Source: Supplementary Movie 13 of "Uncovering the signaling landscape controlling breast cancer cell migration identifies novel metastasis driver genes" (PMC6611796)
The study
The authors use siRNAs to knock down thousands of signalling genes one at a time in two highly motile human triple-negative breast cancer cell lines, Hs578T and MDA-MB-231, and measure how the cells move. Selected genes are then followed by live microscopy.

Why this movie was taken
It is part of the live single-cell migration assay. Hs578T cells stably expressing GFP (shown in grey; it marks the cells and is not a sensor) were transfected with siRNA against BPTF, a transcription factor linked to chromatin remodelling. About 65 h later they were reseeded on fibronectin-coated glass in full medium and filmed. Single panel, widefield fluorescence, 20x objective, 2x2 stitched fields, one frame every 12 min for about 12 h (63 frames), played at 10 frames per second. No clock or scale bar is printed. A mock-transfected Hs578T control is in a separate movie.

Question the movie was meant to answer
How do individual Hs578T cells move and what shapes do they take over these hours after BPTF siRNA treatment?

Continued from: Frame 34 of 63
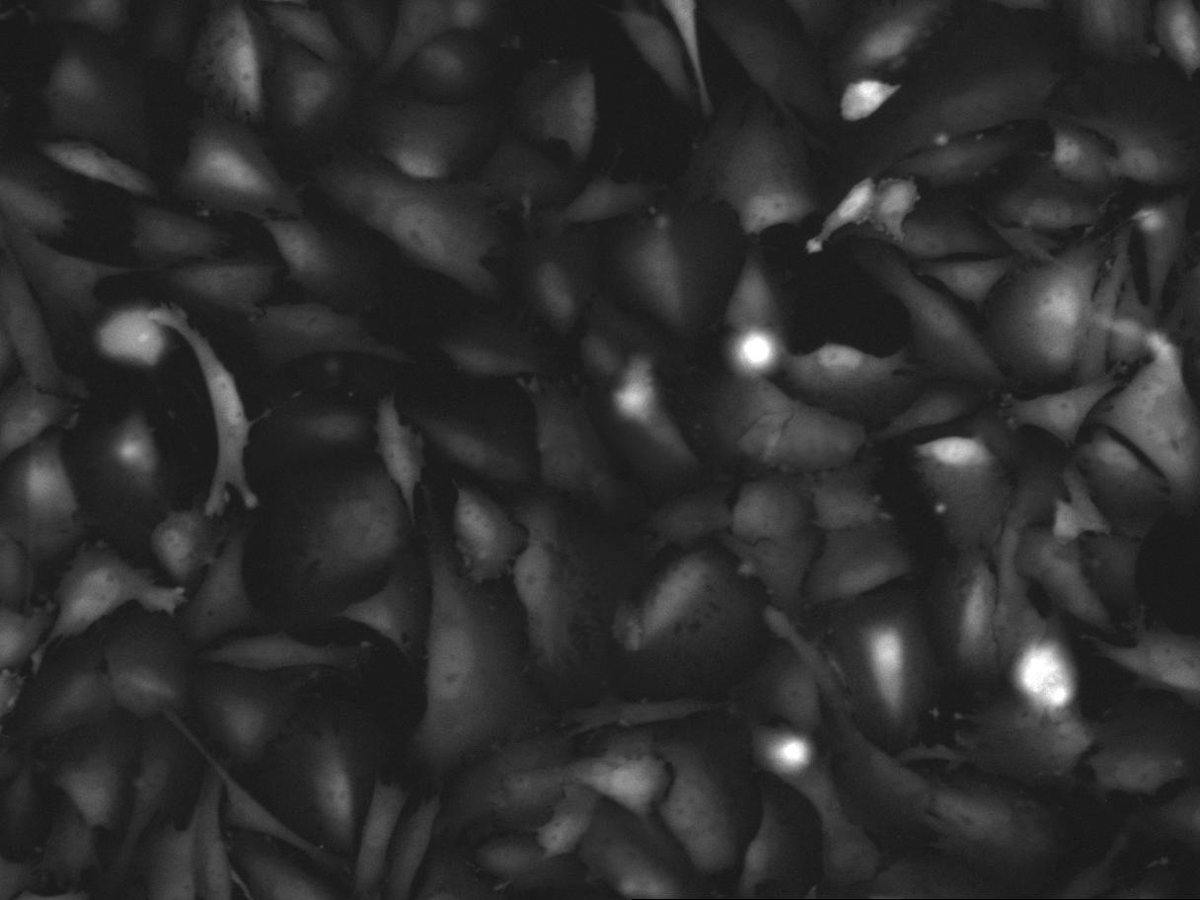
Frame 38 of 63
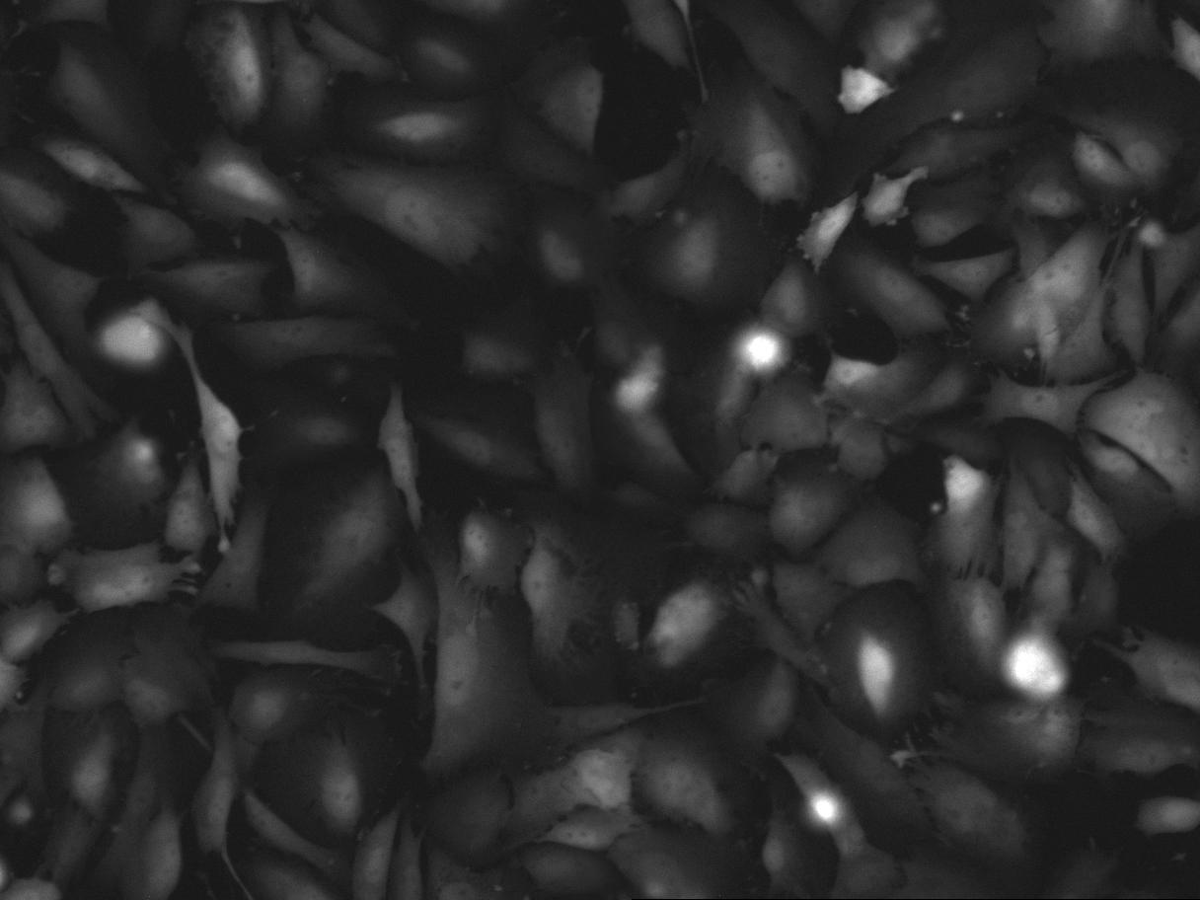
Adhesion failure now strips one cell of its spread edge almost at once. The large flat cell near the centre keeps its diagonal ridge and broad skirt for over 20 minutes, then loses the skirt within one 12-minute interval, leaving a smooth rod-like body in bare space. Contraction probably overcame the remaining adhesions. A fainter apron surrounds it in the next frame, so it may already be re-spreading, although neighbours could be moving in.

Spreading dominates near the compact pair. Cells beneath and beside the rounded gap advance and close most of it, while the left member replaces its bulb-tipped process with a broader, ragged spindle and separates from its partner.

Beside the right-hand gap, the crosswise ridge gathers into a ragged upper end and its fan narrows, leaving comb-like retraction fibres below. The lower-centre sphere travels with a tapered body, so it is probably the thick part of a crawling cell or rides on one. The other two bright round cells show no daughters.

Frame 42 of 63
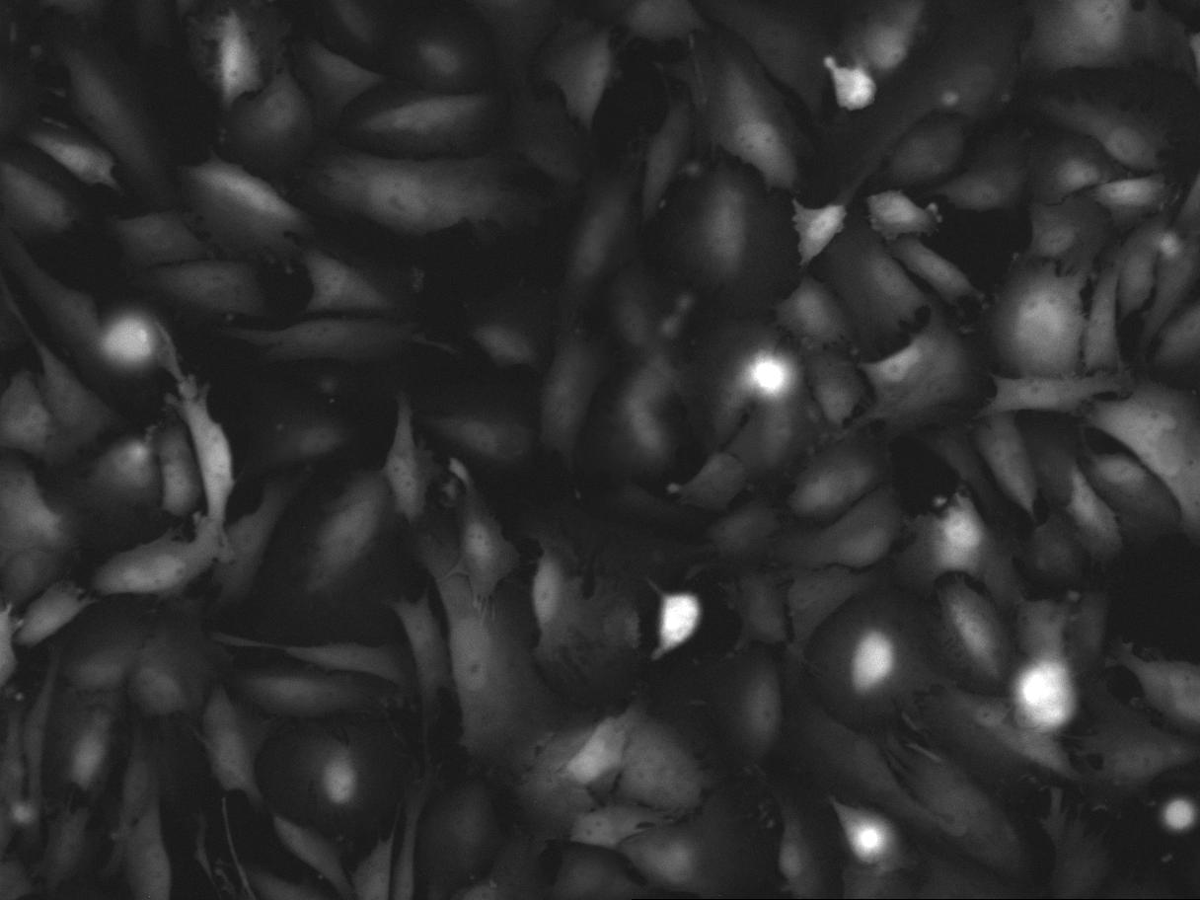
Contraction still overrides adhesion, and one rounded cell is apparently lost. Below the centre, a cell, apparently the one stripped earlier, draws in its thin apron over about 24 minutes, then tightens into a small angular body tethered by pointed strands in bare space. Its re-spreading therefore failed, and residual adhesions probably hold it. Above it, the smaller of the two cells that rounded together nearly five hours ago never divides: it elongates, leaves a beaded remnant behind, then its bright body fades within the last 12 minutes beside a flat neighbour that was already there. Flattening should have kept the GFP in place, but the total signal in that area drops by about a quarter in this step, so the cell probably detached or lysed.

Space is redistributed too. The rounded gap near the compact pair nearly closes, but another opens farther right beside a large flat cell that pulls in its triangular process and becomes a smooth oval. The pair's left member shortens into a triangle, so its polarity did not last.

Beside the right-hand gap, the ragged upper end withdraws and the body moves back into its fan, an axis reversal. At lower right, an oval cell becomes spherical. The lower-centre sphere travels on with a tapered tail; none of the older spheres shows daughters, and the upper one has been round for over four hours, long for ordinary mitosis.

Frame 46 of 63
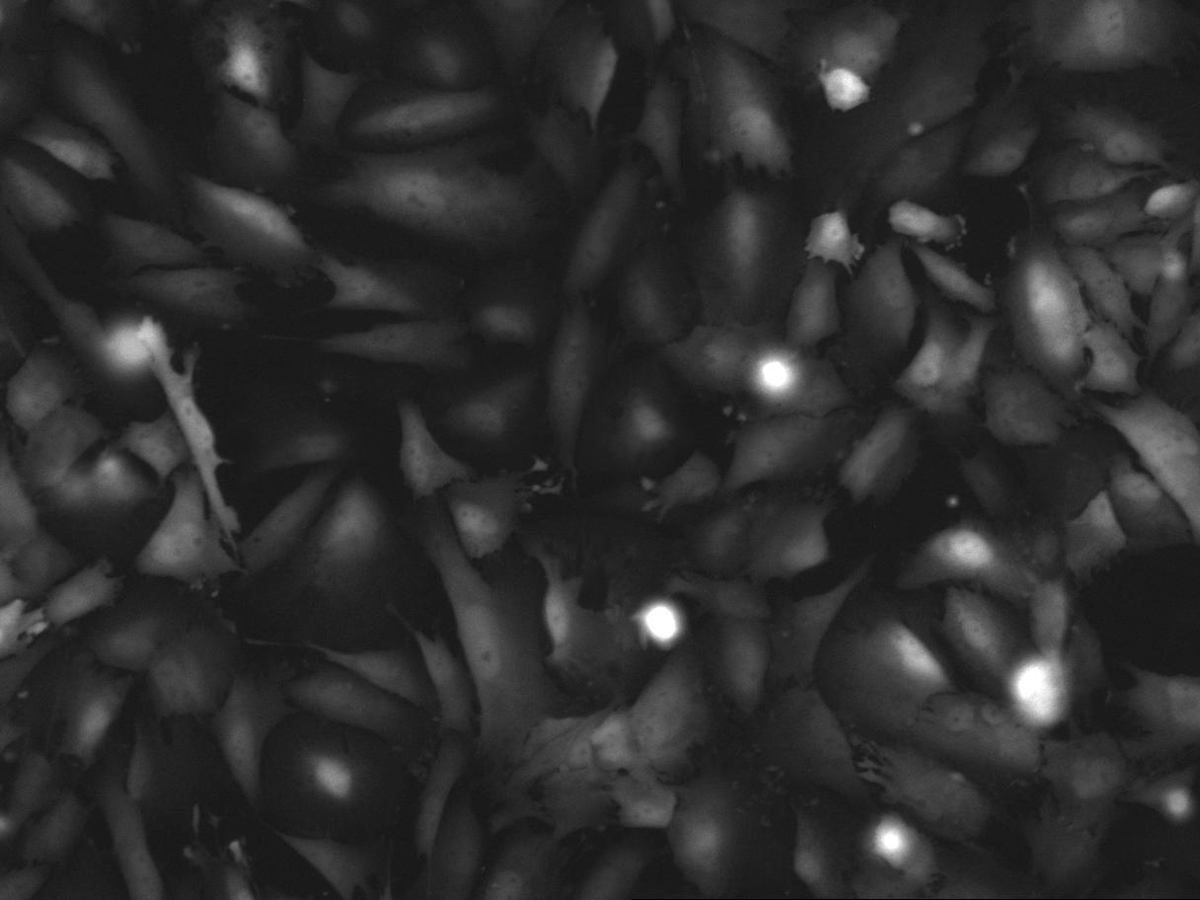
Polarity now emerges in a cell that had been balanced, while another has probably divided. Left of the very bright cell, the broad-skirted cell keeps its thick body central at first, then over the last 24 minutes stretches it and shifts it to one margin, leaving a wide lamella opposite. Probably one lamella has outcompeted the others, though the cell has not yet clearly travelled.

At the lower right edge, the cell that rounded in the previous hour stays spherical until about 24 minutes in, when its surface becomes lumpy. It then appears as a smaller sphere beside a thin spread body with pointed ends. That timing suits mitosis with one daughter spreading first, although a neighbour moving in from outside the field is possible.

Adhesion loss finishes in the small tethered cell below the centre: its pointed strands shorten and almost disappear, and it becomes a smooth sphere that shifts sideways. That sequence fits release of residual adhesions better than ordinary mitotic rounding, though viability is unknown.

Left of centre, the arc-shaped tailed cell straightens after parting from the cell at its lower end, then extends its upper end over a round neighbour, apparently reversing its front. Beside the central-right gap, one cell pulls back its blunt end and another flattens crosswise, so bare space widens.

The compact pair's left member sprouts several short spikes without a stable front. The upper sphere, round for over five hours, still shows no daughters.

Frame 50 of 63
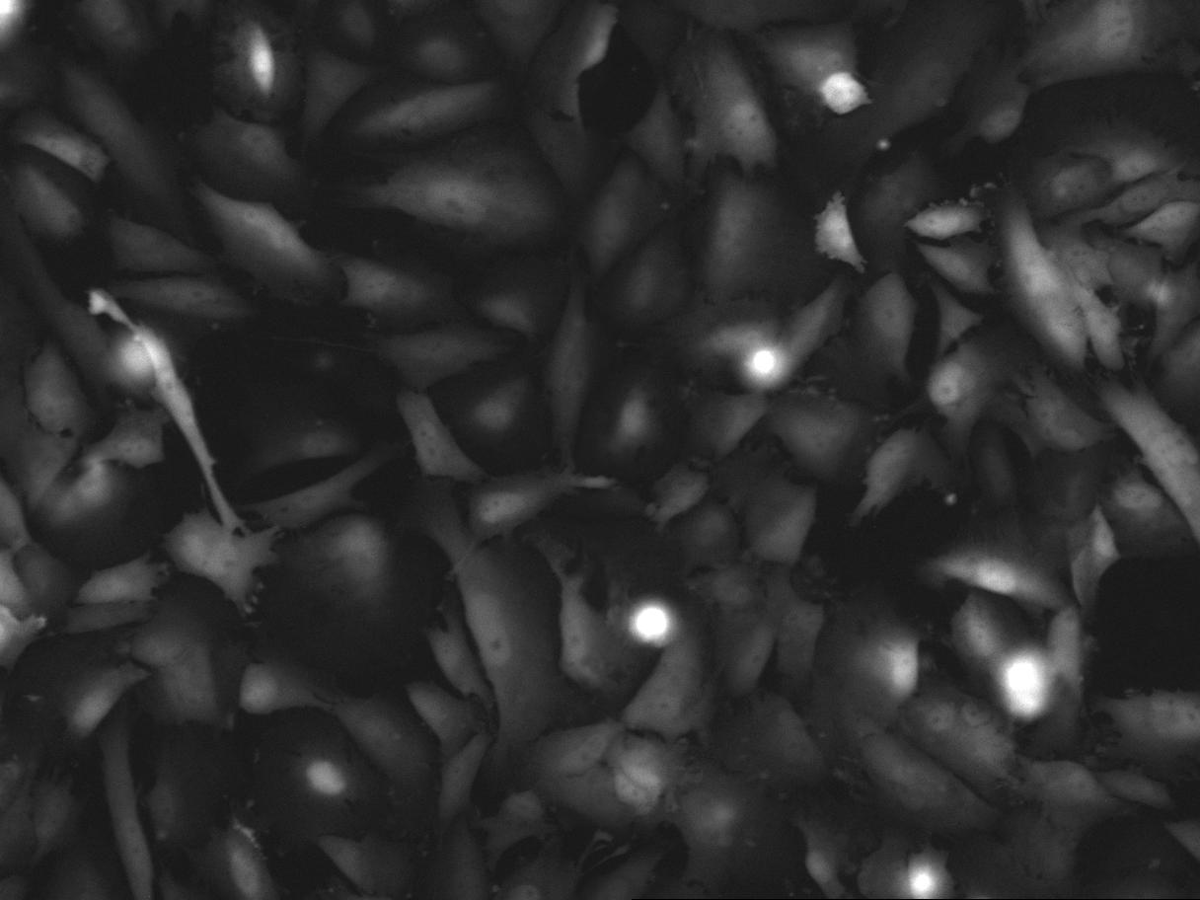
Earlier polarity decisions now produce short steps, but most cells still pivot around adhesions. The broad-skirted cell left of the very bright one keeps its wide lamella; its body bunches up within 12 minutes, then flattens against the opposite margin and edges toward the lamella. This supports a stable front and rear, although travel is small.

At the lower right edge, the smaller sphere also spreads, and two similar spindle-shaped cells now lie side by side and then separate. The parent was spherical for less than an hour, so this is probably a completed division, the only one I can follow here; the nearby field edge leaves some doubt.

At the central-right gap, an oval cell pushes a ragged process into the space and narrows behind it. Above it, a fork-armed cell stretches until, in the latest frame, its rounded body parts from a triangular piece, either a separate neighbour or a detached rear. The crosswise cell below thins into a ridge, leaving the gap open.

Left of centre, the tailed cell extends its upper tip past the round neighbour while its lower end stays attached and its body thins, supporting the front reversal but showing incomplete rear release. Near the upper centre, cell edges draw back and a slit becomes an oval gap.

The upper sphere, round for over six hours, shows no daughters, so ordinary mitosis is unlikely; arrest or poor attachment remains possible.

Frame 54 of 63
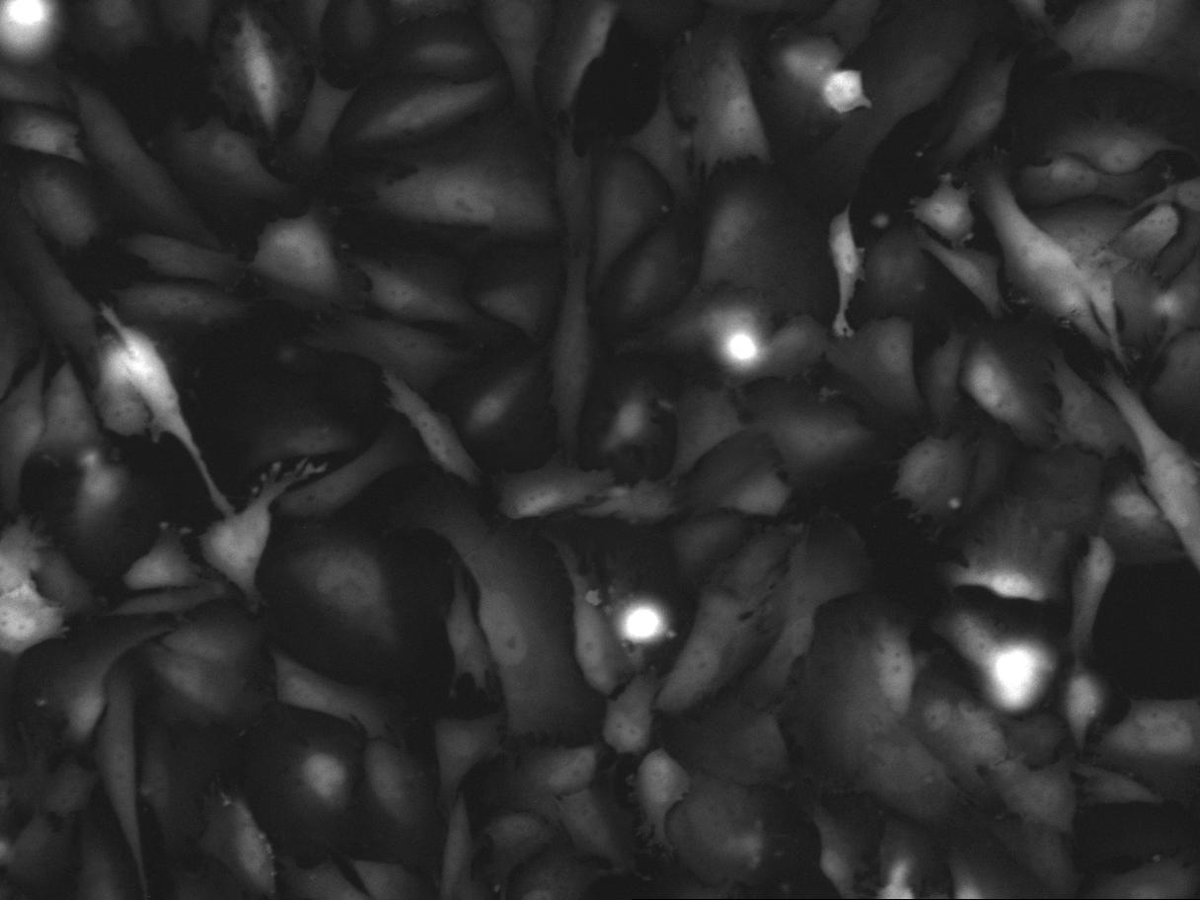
The cells keep starting fronts, but persistence depends on whether the rear lets go. At the central-right gap, the oval cell extends its ragged process for another 12 minutes, then withdraws it and becomes compact with short spikes all round, so that front failed. A thin, fan-shaped lamella from the cells to its lower left enters the same gap instead. The crosswise cell below keeps its thick ridge almost in place while its lamella lies above and a slit opens beneath. The broad-skirted cell's body flattens with little net travel, weakening the earlier reading of sustained polarity.

Rear release is clearer in the upper left: a spindle cell draws in its tail, mostly within 12 minutes, and becomes broad. Left of centre, the tailed cell's body thickens near its upper end as its still-anchored lower tail thins. The compact pair's left member again stretches into a bulb-tipped spindle while its partner contracts. The upper sphere shifts slightly, still without daughters.

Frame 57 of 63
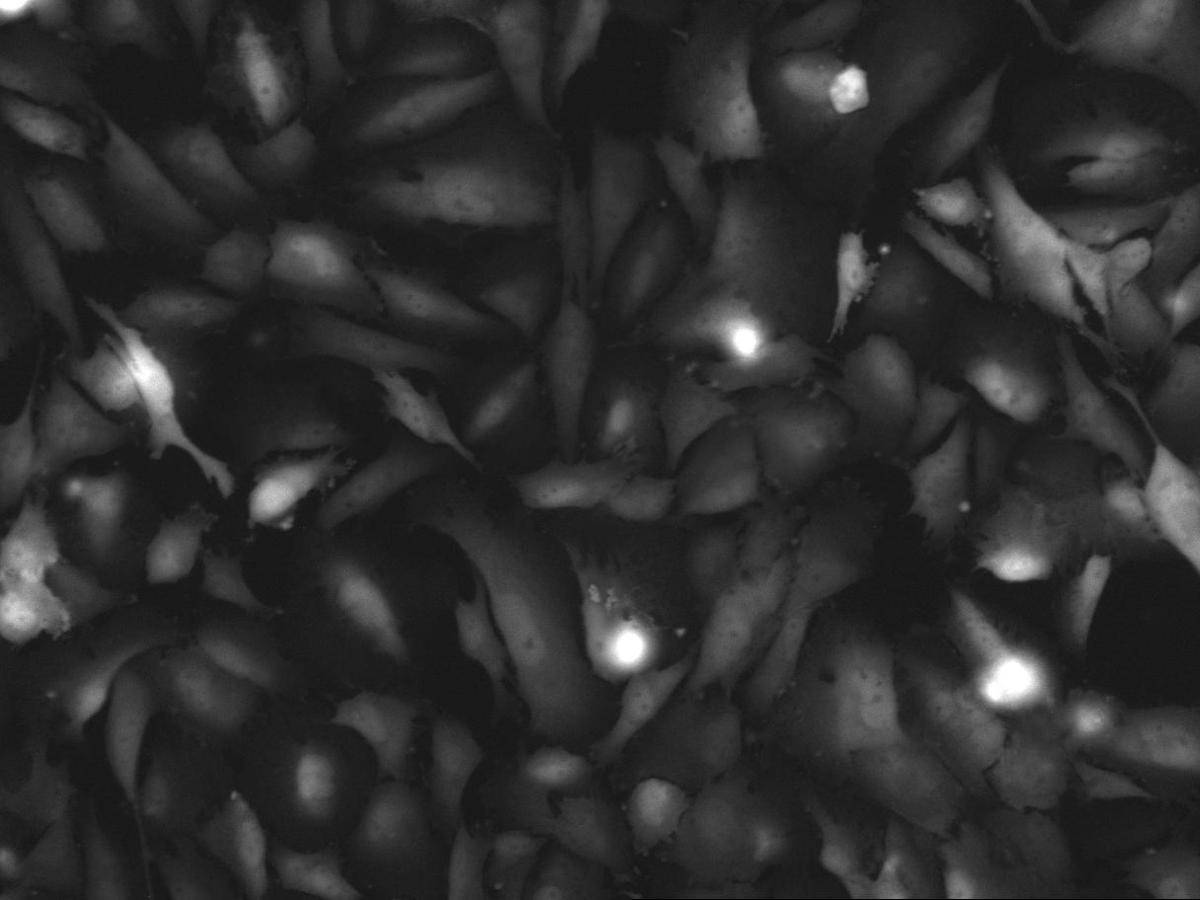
Rear release now turns protrusion into real movement in two cells. Left of centre, the triangular cell touching the tailed cell's lower end first stretches toward the side where its ragged process was already spread, then lets go of its rear within the last 12 minutes and gathers into a compact oval at its former front. That sequence fits stored tension pulling the body forward once rear adhesions fail. Freed from this neighbour, the tailed cell's lower end shortens, thickens and forks instead of detaching, so its rear is still anchored. At the right edge, a long cell thins its upper end to a strand as its body draws away and broadens.

At the central-right gap, the spiky oval cell lengthens again, with a ragged end facing the space, so its failed front was followed by another attempt. The opposing fan advances modestly. The sphere below the centre, the cell that lost its skirt and last tethers hours ago, slides within 12 minutes onto the edge of a flat neighbour, more than half its own width, and then stays there among small bright fragments. It could be crawling, riding on that neighbour or being taken up by it. The upper sphere still shows no daughters.

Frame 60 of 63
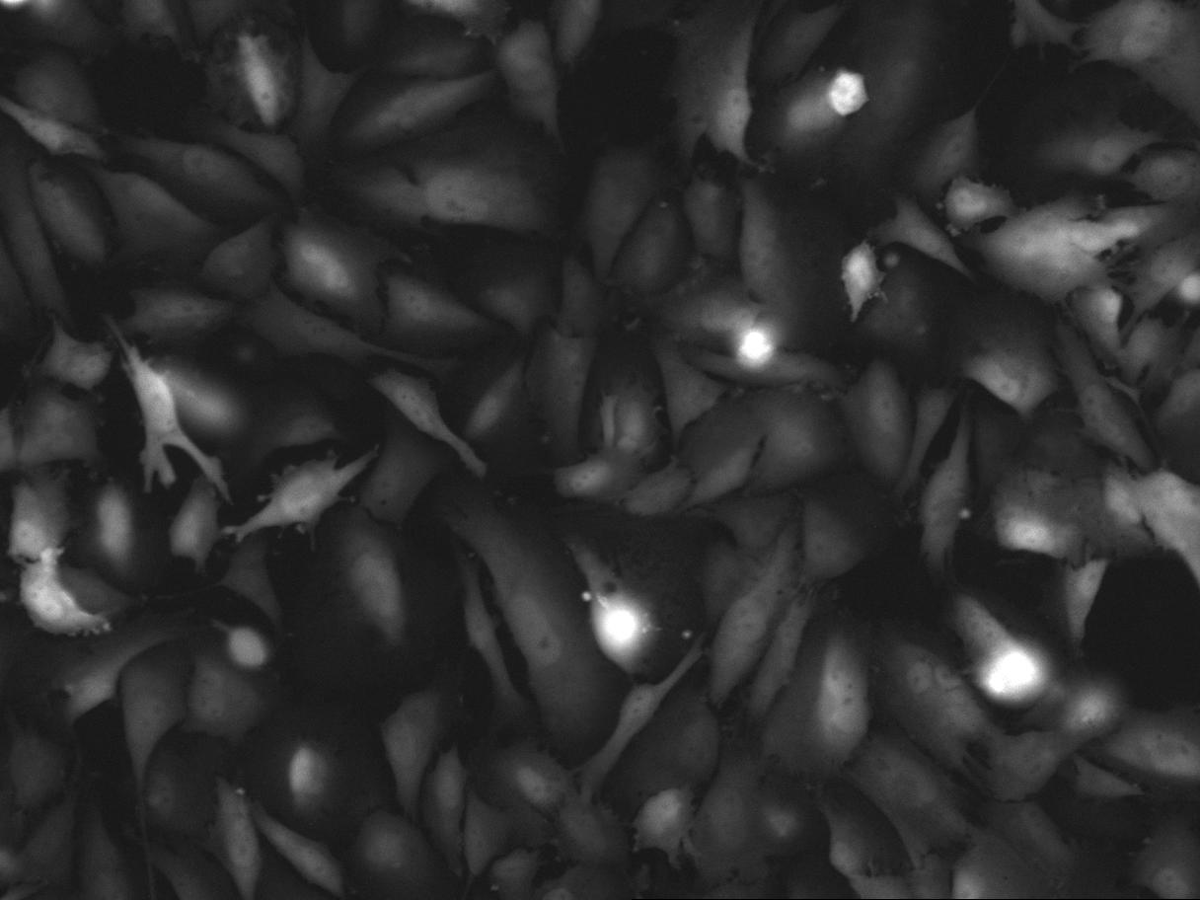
Rear release did not commit the oval cell left of centre to its new direction. Within 12 minutes it sends forked, blunt processes back toward the side it had just vacated while keeping its ragged front, and by the latest frame it is a spindle drawn out at both ends. Its body has barely advanced, so the earlier rear release gave a single step. Probably the drop in rear contraction let actin assembly restart there. The tailed cell beside it elongates its second lower branch, which splits at the tip, so this end is protruding and is no longer just an anchored rear.

Below them, a flat spindle narrows over 24 minutes, then collapses within 12 into a small, smooth oval trailing a thin strand; mitotic entry or adhesion loss could explain this. Right of the compact pair, a large cell withdraws its upper point and broadens crosswise, while the pair's left member retracts its tail into short spikes. The upper sphere still shows no daughters.

